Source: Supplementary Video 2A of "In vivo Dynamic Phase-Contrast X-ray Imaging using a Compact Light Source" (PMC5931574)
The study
The authors use propagation-based phase-contrast X-ray imaging at a laboratory compact synchrotron source (25 keV) to film respiratory processes in small animals, including the delivery of liquid to the airways.

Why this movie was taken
It is one of two films of liquid dosing into one nostril of a living, anaesthetised, spontaneously breathing female C57BL/6 mouse (not ventilated). A micro-syringe tip sits just above the nose, at the top of the frame, driven by a remote pump. The fluid is iodine contrast agent, which absorbs X-rays, mixed 1:9 with Sky-Blue dye. Grey is the X-ray image: bone is dark and phase contrast outlines airway edges. Pseudo-colour is the intensity difference from a pre-delivery frame, after image alignment, and is meant to mark the fluid. Single panel. Images were taken at 2 Hz with 100 ms exposures; no clock or scale bar is visible. By the order in the text this is probably mouse M01 (20 µl over 500 s) rather than M02 (40 µl over 250 s), but the file does not say.

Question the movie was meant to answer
Where does the liquid go during delivery into one nostril, and how does its distribution change over time?

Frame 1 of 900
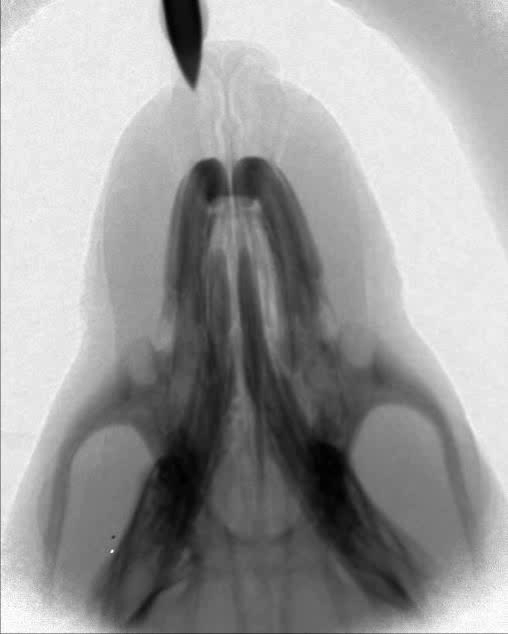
The system is the nose of a living, anaesthetised mouse, seen through the head with the snout tip uppermost. Air enters two nostrils separated by the septum, passes the narrow vestibule, then flows around thin, mucosa-covered turbinates before both sides join at the nasopharynx behind. The lining warms, wets and filters air; in the mouse nose generally, cilia move mucus mostly toward the throat, and mice at rest breathe almost entirely through the nose. Liquid placed at one nostril can therefore be drawn in by inspiration, held by capillarity in the slit-like passages, carried by cilia, swallowed, aspirated or blown back out. The experiment asks which regions it reaches, whether it stays on one side, and how long it remains.

At present the airways appear undosed: no fluid signal overlays the anatomy, so this serves as the baseline. The pale, winding paired lines near the snout tip are the air-tissue edges of the anterior passages flanking the septum, and the streaky pale region behind the incisors is probably air among the turbinates. The dense incisors, the tooth-bearing jaws diverging behind them and the zygomatic arches overlie one another in projection, so depth cannot be judged. Far behind, two parallel dark lines bound a tube running off the rear of the field, probably the lower pharynx, larynx or trachea. The delivery tip already sits at one nostril, and a grey drop already hangs on its shaft, unmarked because it belongs to the baseline. A single frame cannot show breathing.

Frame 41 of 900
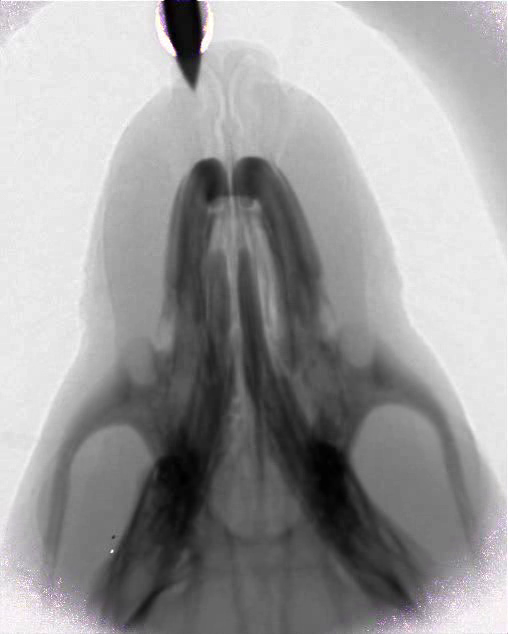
The nose is still undosed: fluid is collecting on the outside of the delivery tip instead of entering the nostril. The drop already hanging on the tip's shaft at the start gains a fluid-marked rim and enlarges steadily, while the tip's pointed end stays uncovered. Surface tension and wetting probably hold the liquid on the outer wall. Inspiration and capillarity in the vestibule cannot act on it until it bridges to the moist nostril rim. If the movie keeps the 2 Hz rate, this is about 20 s of delivery, or roughly 0.8 µl at the slower pump setting, if the pump ran throughout; the whole drop is larger, because some of it was there before the movie began.

The passages flanking the septum and the turbinate region show no fluid signal, and the air-tissue edges remain sharp. The speckle over the cheeks and field corners is noise where detected X-rays are few, not liquid reaching those tissues. Dosing of the airway may therefore arrive in pulses as drops transfer, even with continuous pumping.

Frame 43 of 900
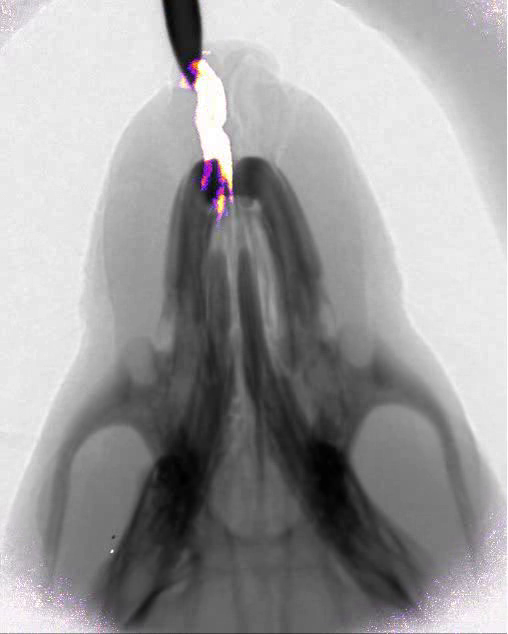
The hanging drop has now transferred into the nostril, and the front of the dosed nasal passage has taken it up almost at once. Within two frames (about 1 s at 2 Hz) the bead leaves the tip's shaft, and a continuous column of fluid signal runs from the nostril rim through the vestibule to the incisors, with fainter streaks reaching the front of the turbinate region. This supports the earlier idea of pulsed delivery: about 20 s of pumping, plus the drop that was already hanging, arrived as one bolus.

Cilia are far too slow for this: even in the mouse nasopharynx, where clearance is brisk, they carry beads at about 14 mm per minute, a quarter of a millimetre per second (PMC8959816). Capillary suction along the wet walls, probably helped by an inspiration, fits better, but 2 Hz sampling cannot separate them.

The septum confines the liquid to one side, and the opposite passage keeps its sharp air edges. The dosed vestibule may be partly blocked, shifting airflow to the other side. Patchiness over the incisors could reflect thin films or dense tooth weakening the difference signal.

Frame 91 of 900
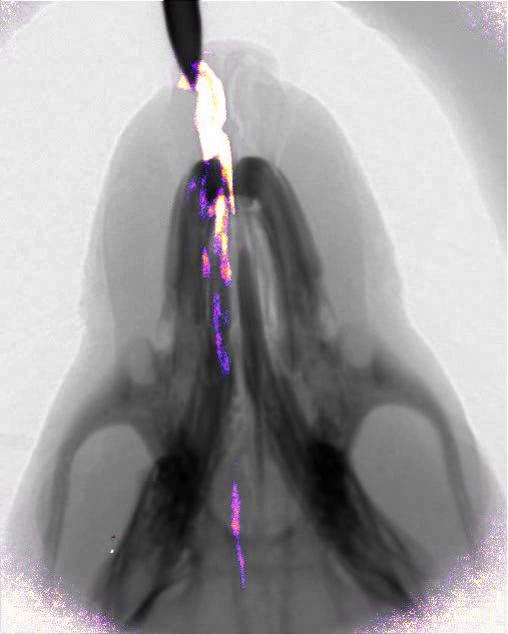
The dosed passage is now carrying liquid back toward the throat, after the abrupt filling at the nostril. Over this interval (about 24 s at 2 Hz), fluid signal thickens behind the incisors and creeps along narrow, separate tracks, probably air slits beside the turbinates. Well behind them a separate streak becomes clear about 18 s into the interval, on the dosed side of the shared airway, probably the nasopharynx, and lengthens for some 5 s. In the last second it jumps farther back, by more than the width of the rear tube, as a thin thread along the dosed-side wall of that tube. One projection cannot fix its depth, so lower pharynx, larynx or trachea are all possible.

The unmarked gap in front of the streak suggests a film too thin, or too hidden by bone, to detect. Capillary wicking and inspiratory drag probably feed these tracks. Cilia may contribute to the slow anterior creep, but the final jump, probably a millimetre or more in a second if the tube is the trachea, is too fast for them alone.

The tip stays joined to the filled vestibule with no large new drop, so delivery now looks continuous, correcting my expectation of repeated pulses. The opposite passage remains clear.

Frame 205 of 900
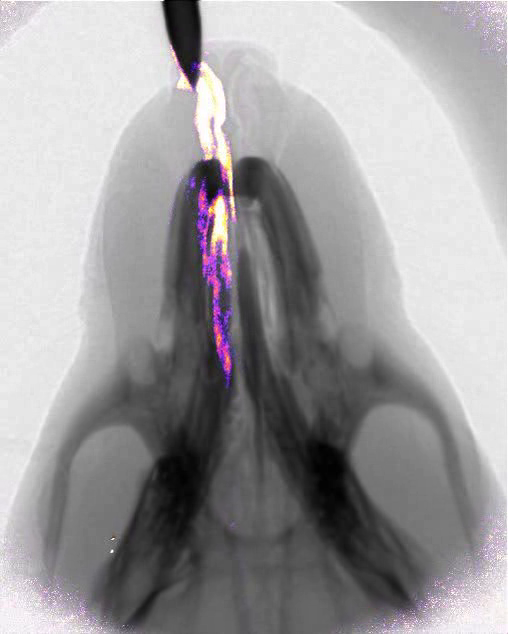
The dosed passage is holding liquid among its front turbinates, while the shared airway behind has first passed a slug onward and then cleared. Within about 4 s (at 2 Hz) of the last note, the thread lengthens along the dosed-side wall of the rear tube until it runs out of the field. Its rear part then vanishes within about a second, the remainder fades, and only a speck is left by 13 s. So at least some liquid left the nose toward the throat or windpipe, followed by clearance or spreading into a film too thin to detect; whether it was swallowed or aspirated cannot be told.

Over the remaining time, the separate tracks behind the incisors thicken and join into an almost continuous streak, yet its rear end advances only slightly. Capillarity in the slit-like passages probably stores the incoming liquid there, with cilia perhaps adding slow drift.

Meanwhile, the solid vestibular column splits lengthwise into two strands. Air may have reopened a channel between liquid-lined walls as liquid drained backward, which would ease any blockage, though overlap prevents certainty. The opposite passage shows no comparable filling.

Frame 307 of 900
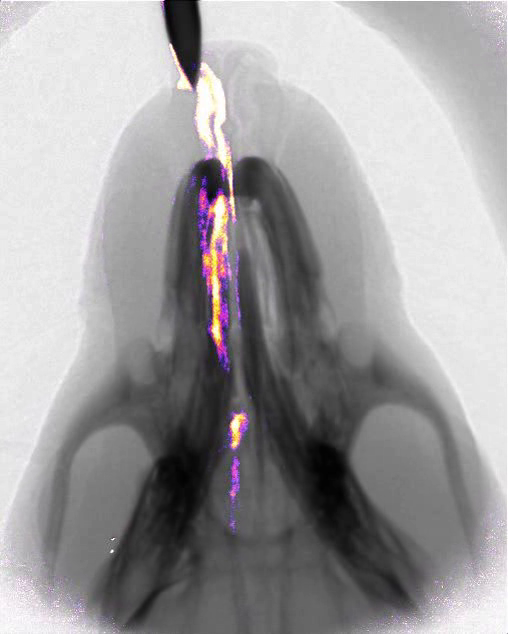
The shared airway behind is briefly bridged by liquid, and then a first lasting pool forms. About 4 s into the interval (at 2 Hz) a band of fluid signal fills the whole width of the rear tube at the field's edge. In successive samples over the next 3 s, signal lines both tube walls, then forms a narrower band across the tube, then a streak on the dosed side farther forward. Both walls are marked again, faintly, several times up to about 14 s, then clear. Lumen-wide signal followed by two lined walls indicates a liquid plug in an air-filled tube, and in the companion film of the second mouse plugs with two concave ends span the same tube. So liquid had entered the airway toward the larynx or trachea, probably from film left by the first slug. Breaths sampled this slowly cannot show which way the plug moved, and cough or aspiration stays a guess.

From about 7 s a small pool appears near the midline behind the turbinate streak. It enlarges quickly, then stays almost in place while a thin trail lengthens behind it. It probably sits at the entrance to the nasopharyngeal duct, held by capillarity.

The turbinate store brightens mainly in the same first seconds, then barely advances, so one disturbance may have shifted liquid in several places.

A faint line strengthens along the septum. It may be a film, but a slight head shift could produce the same edge. The opposite passage shows no bulk filling.

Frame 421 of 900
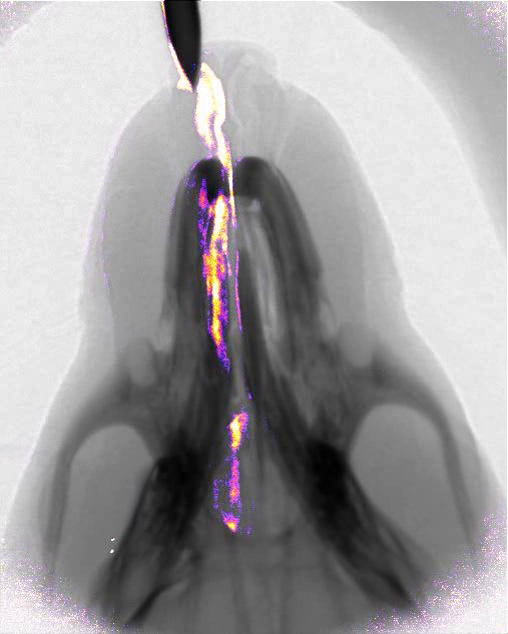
The nasopharyngeal airway is now storing liquid in a second place, farther toward the throat. The trail behind the first pool becomes more continuous, and its rear end swells into a small new pool, clear by about 20 s (at 2 Hz) and then almost stationary. The front turbinate store and first pool barely change, which supports liquid passing through them once loaded. The stopping point probably reflects a narrowing or fold, perhaps near the rear of the soft palate, where capillarity holds liquid until it is swallowed or drawn on; neither is seen.

From about 30 s, a faint curved track builds beside the trail and toward the new pool. Liquid may be spreading as a film along the side wall of the nasopharynx, leaving air space between, though a shifted bone edge could look similar.

The strengthening septal line is now less convincing as fluid, because the dosed side's cheek outline gains a similar fringe, suggesting slight head movement. The opposite passage still shows no bulk filling.

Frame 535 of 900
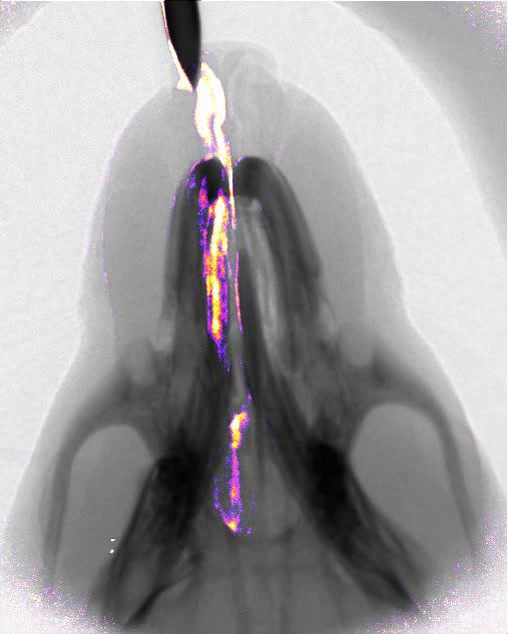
The dosed nasal passage is near a steady state, probably passing new liquid on about as fast as it arrives. Over this interval (about 57 s at 2 Hz), the vestibular column, front turbinate store and both nasopharyngeal pools keep nearly the same extent. The tip stays joined to the vestibule without a growing drop, so liquid is not visibly backing up. If the pump is still running at the slower setting, roughly 2 µl more has entered. It probably leaves toward the throat as films too thin to detect, perhaps then swallowed, though saturated signal could hide some thickening in the fullest regions.

The side track in the nasopharynx persists and looks slightly more joined to the rear pool, which modestly favours a wall film.

The septal line stays strong for most of the interval but drops out repeatedly for about 1 to 4 s, returning each time to the same level. The septal edge of the turbinate store brightens whenever the line drops, and the dosed-side cheekbone shifts by a fraction of its outline at the same moments. So my earlier suggestion of a septal film now looks wrong; small head movements fit better, perhaps with breathing, since resting mice breathe 90 to 200 times a minute (PMC6927518), too fast for this sampling. The opposite passage still shows no bulk filling.

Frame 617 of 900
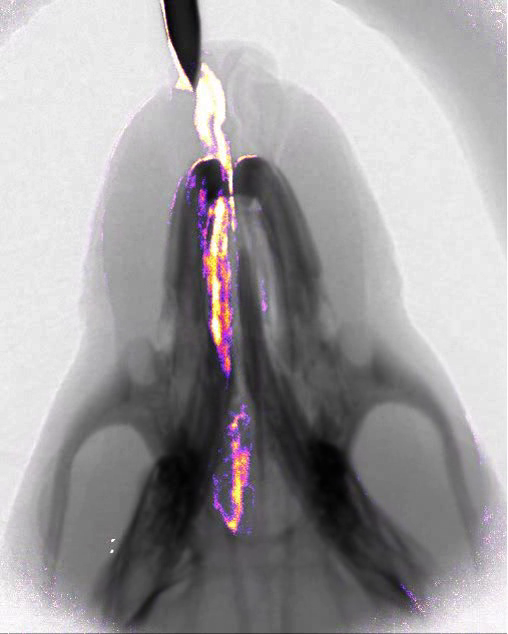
The nasopharyngeal airway has released its first pool toward the throat, so the steady state I described was only a pause. For about 20 s (at 2 Hz) the pool holds. By about 27 s its front thins, and over the next 14 s the trail behind brightens and widens while the pool shrinks to a thin, looped outline. That order suggests stored liquid shifting backward. Capillarity probably held it until added volume or airflow overcame it, leaving wall film around a reopened air space. The rear limit hardly moves, so the second stopping point still holds; no swallow or aspiration is visible.

The front turbinate store also lengthens toward the throat from about 27 s, so fresh liquid may be feeding this outflow, though the gap between them persists.

A small patch now marks the opposite passage. Crossover is possible, but fringes on both incisors and the cheek point to slight head movement. That passage still shows no bulk filling.

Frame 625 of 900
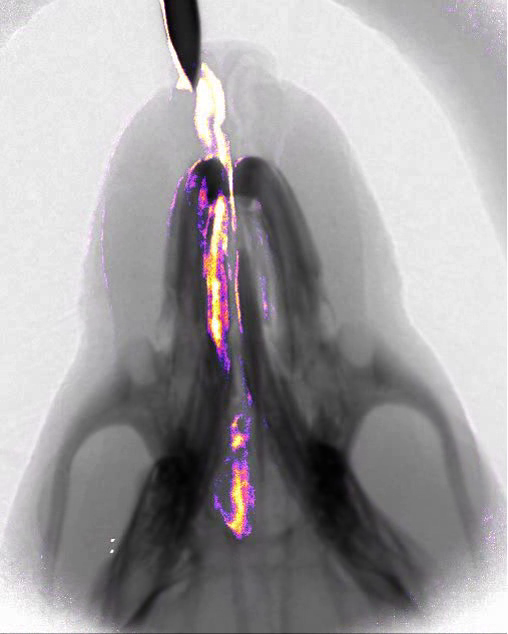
The nasopharyngeal airway is beginning to refill at its first holding site, only about 4 s (at 2 Hz) after that pool thinned. A compact bead gathers at the rear of the looped outline within about 1.5 s and persists. The trail behind it widens and its rear end creeps slightly toward the throat, so the second stopping point now looks a little leaky. Capillarity is probably collecting liquid at the same narrowing again, which supports repeated filling and release, while the loop's clear centre may be air enclosed by wall film.

The turbinate store's rear tip fades slightly, so it may be supplying this liquid. A faint track now partly bridges the gap in front of the loop, but it shows first beside the loop and only later farther forward, which suggests a thickening film or an edge more than an advancing front.

The septal line returns as the cheek and incisor fringes change, which again favours head movement. The strands in the opposite passage stay ambiguous, without bulk filling.

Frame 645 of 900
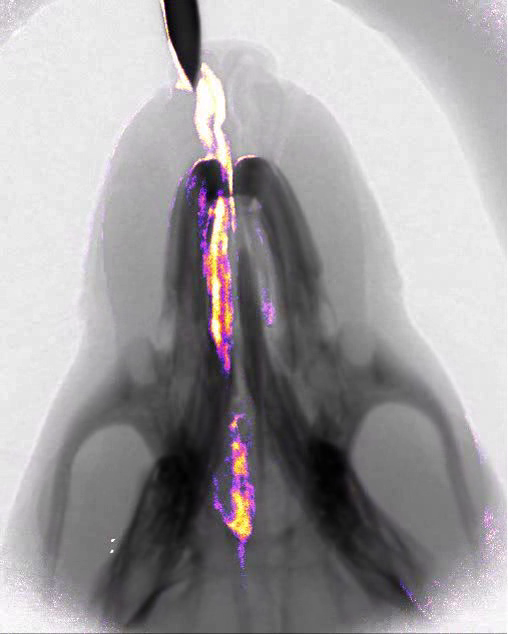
The nasopharyngeal airway is now leaking liquid past its second holding site toward the throat. Within about 1.5 s (at 2 Hz) a thin midline thread extends from the rear pool, then persists for the rest of the interval with little further advance. The rear pool probably overflowed its capillary hold, perhaps helped by airflow; the thread may be a film along the pharyngeal wall, but whether it is swallowed or aspirated is not visible.

The bead at the first site meanwhile lengthens backward over about 8 s into a second column, nearly meeting the rear pool, whose front has drawn back. Liquid thus still moves through in discrete portions.

The track bridging the gap ahead of the loop vanishes together with the septal line as the incisor fringes change, so my suggestion of a thickening film there now looks wrong; head movement fits better. The small patch in the opposite passage gradually strengthens before that shift and remains after it, making slight crossover more plausible, though unproven.

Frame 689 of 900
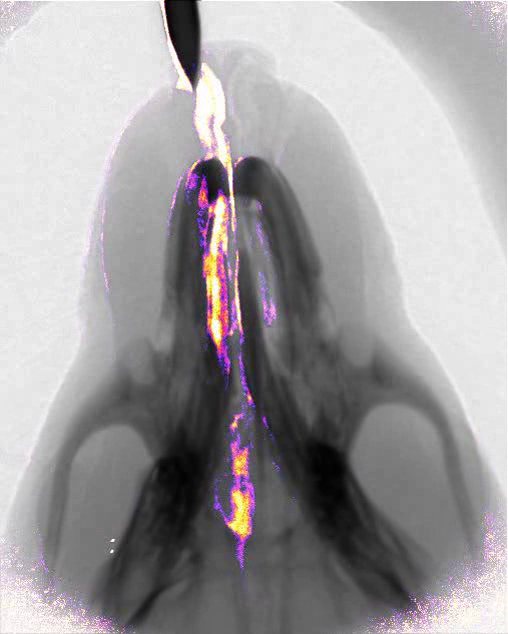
The nasopharyngeal airway is in another holding phase: it passes no visible new slug backward during these roughly 22 s (at 2 Hz). The rear pool extends slightly forward toward the refilled column, suggesting that a little liquid drained between them, while the thread beyond it persists without advancing. This fits overflow into a thin wall film followed by renewed capillary holding, though continued flow within that film would be invisible.

The dosed passage instead gains signal modestly on its outer side beside the incisor, and a small spur forms at the turbinate store's rear, toward the septum. Both remain when the septal line weakens, so liquid is probably wicking into neighbouring slits.

The septal line repeatedly strengthens and fades with the cheek fringe, again favouring head movement, perhaps breathing sampled too slowly to follow. The opposite passage keeps its small patch throughout, but its apparent lengthening partly tracks those shifts, so slight crossover remains possible without bulk filling.

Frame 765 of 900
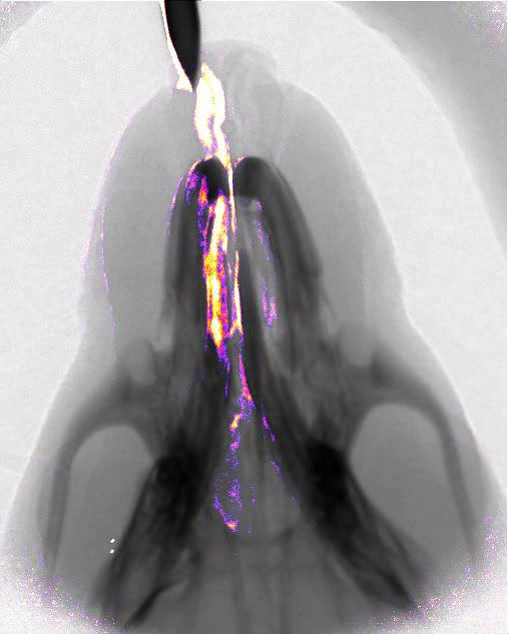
The nasopharyngeal airway has now emptied its rear pool, ending a slow drain with an abrupt release. Over about 37 s (at 2 Hz), the column behind the first site shrinks to a thin remnant as the rear pool fills forward and brightens, so liquid was probably moving from one capillary hold to the next. Then, between two samples about 1 s apart, the rear pool, the thread beyond it and the column's remnant all disappear together. This is far too fast for cilia or seepage.

A single swallow could sweep the pharynx this way, and a burst of airflow or aspiration could also clear it; the destination is not visible. Unlike the earlier plug, this release leaves no lining on the walls of the rear tube, which slightly favours a swallow, though sampling could miss a brief passage. The turbinate and vestibular stores stay loaded and the small bead on the first site's loop stays in place, so the clearance was local and head movement cannot explain it. The curved side track and a small bead at its end remain, consistent with residual wall film around a reopened airway.

The line across the gap vanishes and then returns stronger, so it remains unreliable as fluid. The opposite passage shows no bulk filling and keeps its small patch.

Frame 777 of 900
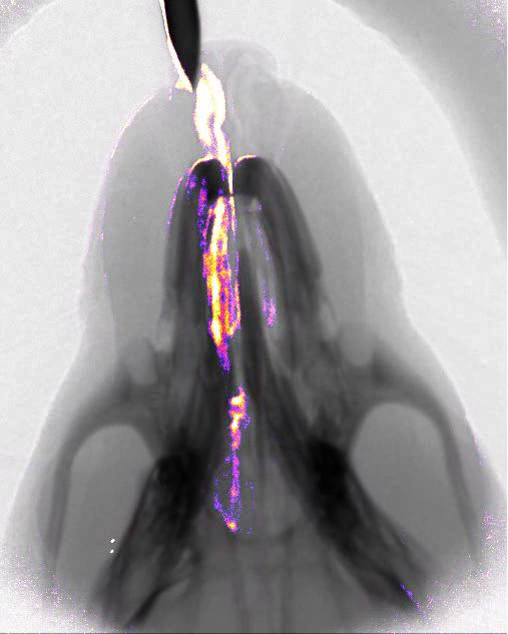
The nasopharyngeal airway is already refilling, within about 6 s (at 2 Hz) of being emptied. A bead thickens at the first holding site over the first 3 s and keeps brightening, then the patchy residue behind it joins into a thin midline trail running toward the second site. Upstream liquid, probably fed from the still-loaded turbinate store, seems to collect at the same narrowing and drain onward along wall film left by the last release. This supports a repeated fill-and-clear cycle in which the abrupt release resets the rear airway while the front stores persist. No swallow or aspiration is visible.

The line across the gap disappears abruptly midway as the septal line weakens and the cheek and incisor fringes change, so it is again best read as head movement. The bead grew before and after that shift, which makes its refilling more credible. Signal beside the dosed incisor also dims with the shift, so my earlier suggestion of wicking there is less secure. The opposite passage keeps its small patch, without bulk filling.

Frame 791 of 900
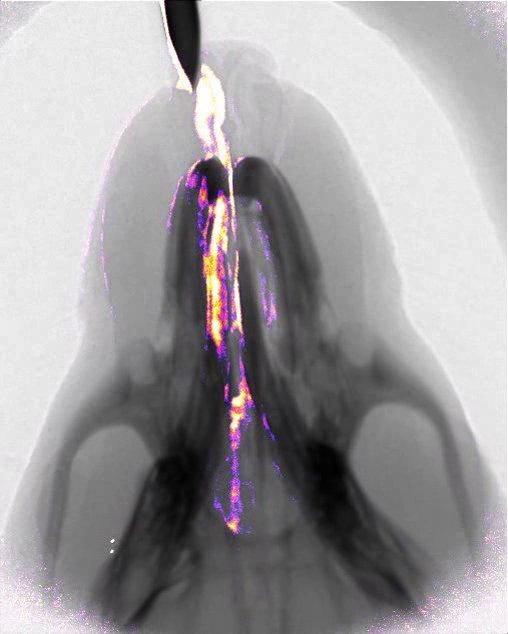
The nasopharyngeal airway is still refilling, with no new release during these 7 s (at 2 Hz). The bead at the first holding site stays in place and brightens somewhat, and the small bead at the second site gains about a third in signal, while the thin trail between them hardly changes. Liquid probably seeps along the wetted wall at a steady rate and accumulates at the two capillary holds, adding to film left by the last clearance. No swallow or aspiration is visible.

Most of the other changes look like gradual head displacement. The septal line, the cheek fringe and a new thin line along the opposite skull edge strengthen together, while the opposite incisor's fringe fades. The turbinate store's septal side dims at the same time, so it has not convincingly drained, and the branches in front of the bead are not secure evidence of inflow. Signal beside the dosed incisor returns with this shift, further weakening my wicking suggestion. The opposite passage's patch keeps its place through the shift, so slight crossover remains possible, and no bulk filling appears there.

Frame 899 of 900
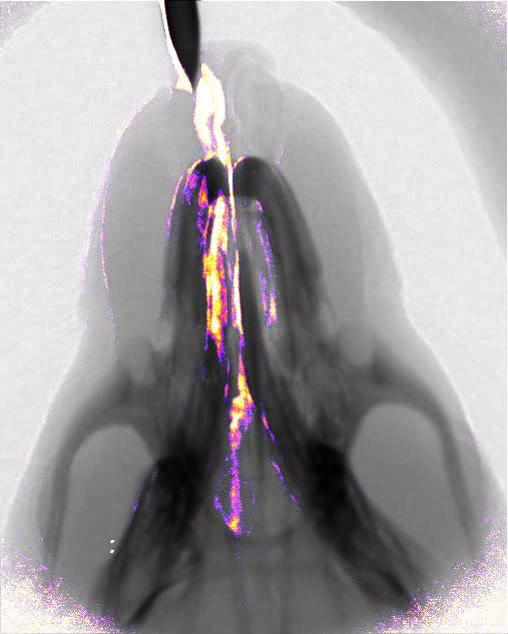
The nasopharyngeal airway ends the movie still holding liquid, with no new release in these 54 s (at 2 Hz). The trail between the two sites keeps nearly the same extent, the second bead brightens over the first half and then eases slightly, and from about 19 s, after brief flickers, a faint thread shows just beyond it and persists. The thread begins while that bead is near its fullest, so the second site is probably overflowing slowly along wetted wall again rather than rebuilding a large pool, and my fill-and-clear cycle is irregular at best. The vestibular and turbinate stores remain loaded, which suggests that inflow leaves as undetectable film; its final destination stays unseen.

The branch ahead of the bead and the dotted jaw-edge line vanish and return with small head movements, while the turbinate store's septal edge changes in opposition, so these changes are not secure as fluid. The opposite passage's patch survives both positions and brightens late, keeping slight crossover possible, but the cheek fringe brightens too. Bulk liquid has stayed on the dosed side in front, reaching the shared airway only behind.

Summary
The mouse nose has two passages separated by the septum that join behind at the nasopharynx. Liquid at one nostril is probably governed by capillarity in the wet, slit-like passages, airflow and swallowing, with cilia too slow for the fast steps (about 14 mm per minute in the mouse nasopharynx, PMC8959816). At an assumed 2 Hz, a drop already hanging on the delivery tip grew for about 20 s, then entered the vestibule as one bolus by 21 s. By 45 s liquid had reached the front turbinates, and a slug behind ran along one wall of the rear tube, leaving the field by about 50 s and fading by 60 s. At about 106 s a liquid plug briefly bridged that tube, and both walls stayed intermittently lined until about 116 s. The turbinates stored liquid and changed little after about 120 s. A pool formed in the probable nasopharynx by 111 s and a second one farther back by about 170 s. The first shifted backward from about 293 s, and the second leaked a thread toward the throat from 314 s. At about 382 s the rear pool and thread vanished within about 1 s, while the front stores and a small bead at the first site stayed. The first site began refilling within seconds, and a thread leaked again from about 414 s to the end, at 449 s.

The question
The movie answers this partly. Frames 43 to 205 show clearly that bulk liquid enters the dosed side and stays there in front, filling the vestibule and then the anterior turbinates. Frames 79 to 103 and 213 to 233 show that some liquid passes beyond the nose into an air-filled tube, probably the lower pharynx, larynx or trachea. Frames 221 to 763 show it held in intermittent portions at two sites in the probable nasopharynx, and frames 763 to 777 show abrupt clearance and the start of refilling. The front store is persistent and the rear store transient. The opposite passage shows no bulk filling; a small patch there from frame 613 keeps its signal through the head movements that switch the septal line, so slight crossover is plausible but unproven. Depth, volumes and final destination (swallowed, aspirated or absorbed) are not resolved, and thin films may go undetected.

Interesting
First, liquid bridged the rear tube at frame 213 and then lined both its walls. The companion film of a second mouse shows plugs with two concave ends in the same tube. I am confident that this is liquid in an air-filled passage, less sure that it is the trachea, and cannot say which way it moved. Imaging several frames per breath with a wider field, plus a breathing trace, would show whether plugs are aspirated or coughed back.

Second, the rear airway emptied within about 1 s (between frames 763 and 765) while the front stores persisted. This could be a swallow, aspiration or a burst of airflow; the absence of lined tube walls afterwards slightly favours a swallow. I am confident of the clearance, not its cause. Faster imaging with swallowing-muscle EMG and breathing traces, plus views of the oesophagus and trachea, would separate these.

Third, liquid stopped repeatedly near the same two sites, suggesting narrowings or folds that hold it by capillarity. I am fairly sure the sites recur, but their anatomy is a guess. CT of the same animal, and repeat doses varying surface tension, would test it.

